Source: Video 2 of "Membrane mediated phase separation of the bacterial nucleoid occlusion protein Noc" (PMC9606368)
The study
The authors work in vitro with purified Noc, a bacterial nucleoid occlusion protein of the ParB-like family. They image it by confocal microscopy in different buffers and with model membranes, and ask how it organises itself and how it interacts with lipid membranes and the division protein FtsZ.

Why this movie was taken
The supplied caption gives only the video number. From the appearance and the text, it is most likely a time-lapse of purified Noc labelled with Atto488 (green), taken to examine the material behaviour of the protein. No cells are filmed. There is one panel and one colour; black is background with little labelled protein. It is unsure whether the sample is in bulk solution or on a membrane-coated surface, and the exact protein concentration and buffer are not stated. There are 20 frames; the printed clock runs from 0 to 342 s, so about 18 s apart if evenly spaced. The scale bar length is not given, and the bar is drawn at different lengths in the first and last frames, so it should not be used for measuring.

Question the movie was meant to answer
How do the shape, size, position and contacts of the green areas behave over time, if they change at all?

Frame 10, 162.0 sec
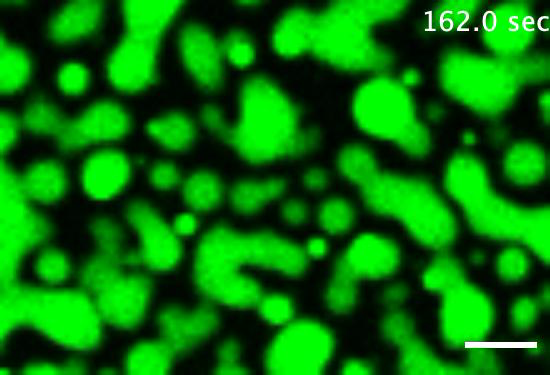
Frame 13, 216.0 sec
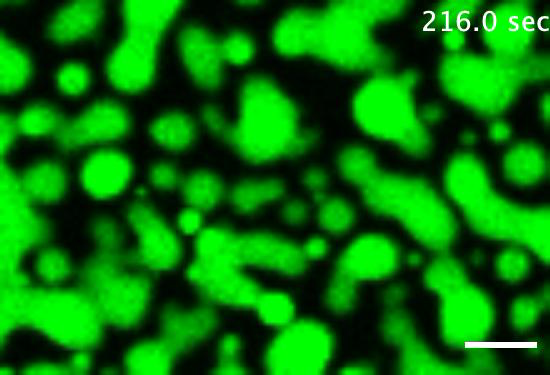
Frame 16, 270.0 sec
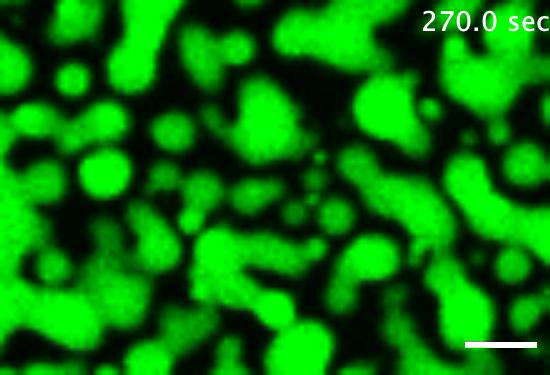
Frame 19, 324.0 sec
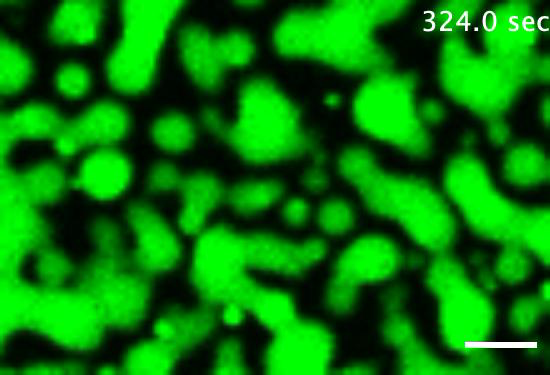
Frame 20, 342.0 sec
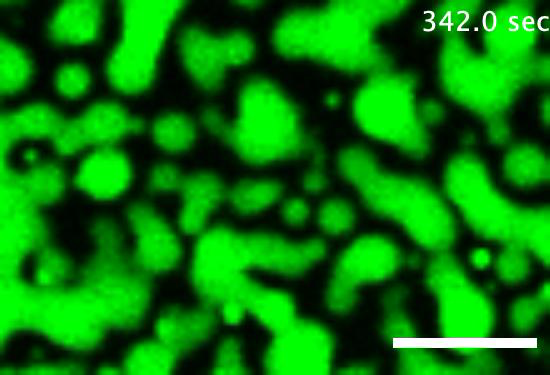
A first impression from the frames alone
Newcomers arrive brighter and sharper than older droplets, then dim and soften with time since landing. Seen: small newcomers often outshine wider, older neighbours, then lose contrast over tens of seconds to minutes, partly before a clear fusion. Established: a droplet near or below the optical section thickness should look dimmer, not brighter, if all dense phase has the same protein concentration. Inference: new droplets may be tall caps that later flatten. They may instead be denser, less bleached, or better focused. Bright, sharp arrivals throughout the movie argue against steady focus drift as the only cause, although arrivals may sit higher.

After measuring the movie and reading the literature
Newly arrived protein droplets fade after landing
In two films of the bacterial protein Noc, small liquid droplets that could be followed after arriving lost brightness over the next one to three minutes and usually looked slightly wider, probably because rounded drops slump into flatter caps, although droplet height was never measured.

What cannot be tested comes first. No z-stack, concentration measurement or separate bleaching control exists, so the cause of this fading is inferred.

The fading is real. Among 34 arrivals detected in dark places, only eight stayed isolated for five frames. All eight lost contrast; seven widened, seven softened, and six did all three. Median contrast fell to 0.58 by 72 s and 0.37 by 162 s. The named droplet at the C tip follows this, partly hidden by clipping; the one above the C was clipped and merged, so it gives little evidence. The claim that newcomers outshine older neighbours needs narrowing: only the C-tip droplet beat every nearby undisturbed spot, and the other seven beat a minority, in a comparison that mixes sizes.

Video 3 supplies the fair comparison. At equal apparent size, in the same frame and neighbourhood, newcomers were brighter in 23 of 23 testable cases (median 1.68 times), and the excess shrank in 21 of 21 pairs by 80 s. Of 37 trackable newcomers, 31 dimmed by more than 4% and all widened; six did not dim that much. Without choosing the brightest frame, 29 of 33 still dimmed while old bodies held at 0.999. Fading followed droplet age more than clock time. Quiet bodies in the main movie lost only 7%. General bleaching or drift is thus too small alone.

I favour wetting at about 60%: a rounded drop slumps, and a wide pinhole of 2.6-4 Airy units makes a thinner drop look dimmer. A constant-volume cap model can give similar numbers, but with freely chosen angle and section height. Important evidence cuts the other way. In the main movie, simple loss of amplitude plus an offset describes seven of eight profiles, flanks outran the background in only two of eight, and two droplets lost more in-plane signal than moderate spreading predicts. Slow sinking from the section or real dilution is therefore not excluded.

The source paper's text, Figs 1-4 and supplement text report fusion, membrane wetting and hours-scale coverage, but no such single-droplet kinetics. Suppl. Fig 2 could not be opened as an image. DNA droplets falling and spreading on bilayers have been filmed and measured in side view. What remains is a modest new example with Noc, and a caution that brightness in such films depends on time since arrival and may not report protein concentration.

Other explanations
Rounded drops sinking slowly or leaving the section without spreading: about 15%. For: amplitude loss with little flank gain in the main movie. Against: widening in 37 of 37 in Video 3; slow settling over minutes is unexpected once a drop is stationary (inference).
Real fall in protein density after arrival (dilution or swelling): about 10%. For: same amplitude-loss result, modest widening. Against: no independent evidence. Not excluded.
Bleaching or dye state: about 5% as main cause. Against: quiet bodies lose 7% in 342 s and old Video 3 bodies stay at 0.999 while newcomers fall. Those are in-field comparisons, not a bleaching control; newcomers carrying a different dye history remain possible.
Common focus drift: about 5%. Against: dimming follows age, and same-frame neighbours differ. A small clock effect in Video 3 is allowed.
Dissolution or ripening: about 5%. For: flux loss in some small drops. Against: radius grows in 7 of 8 and 37 of 37.
Clipping: hides early fading in three of the eight newcomers and cannot create it.

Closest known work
Nearest, opened: PMC12376574. DNA droplets formed in bulk fall on 70:30 DOPC:DOPG bilayers and deform while wetting, with orthogonal views over time and wetted diameters of 10 droplets saturating after about 57 min; contact angle 63 degrees. Same: arrival then spreading. Different: DNA, z-stacks, slower. LEFT AS NEW: only the age-linked single-plane fading of Noc droplets, and its use as a caution against reading brightness as concentration.
PMC10586374, opened in passages: macromolecular droplets wet and spread on common slides, complicating assays; the paper is about preventing it.
PMC11919390, opened in passages: contact angles of Ddx4 condensates on bilayers after 1 h, with imaging aberrations; no arrival kinetics seen.
PMC9670838, opened in passages: FtsZ-SlmA condensates with bilayers; no matching fading found.

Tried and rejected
My first use of crossing radial profiles as evidence for spreading is withdrawn: flanks beat the background rise in only 2 of 8. Age-versus-clock regression in the main movie was inconclusive. Floating-background flux (0.65-0.7) and fixed-aperture flux are both disturbed by neighbours. Raw Video 3 traces carry field-wide wobble and were normalised. Free blur-plus-gain fits chose implausible gains above 1 in several droplets and cannot tell defocus from spreading. A section centred on the surface did not give the flux losses in the model unless thick.

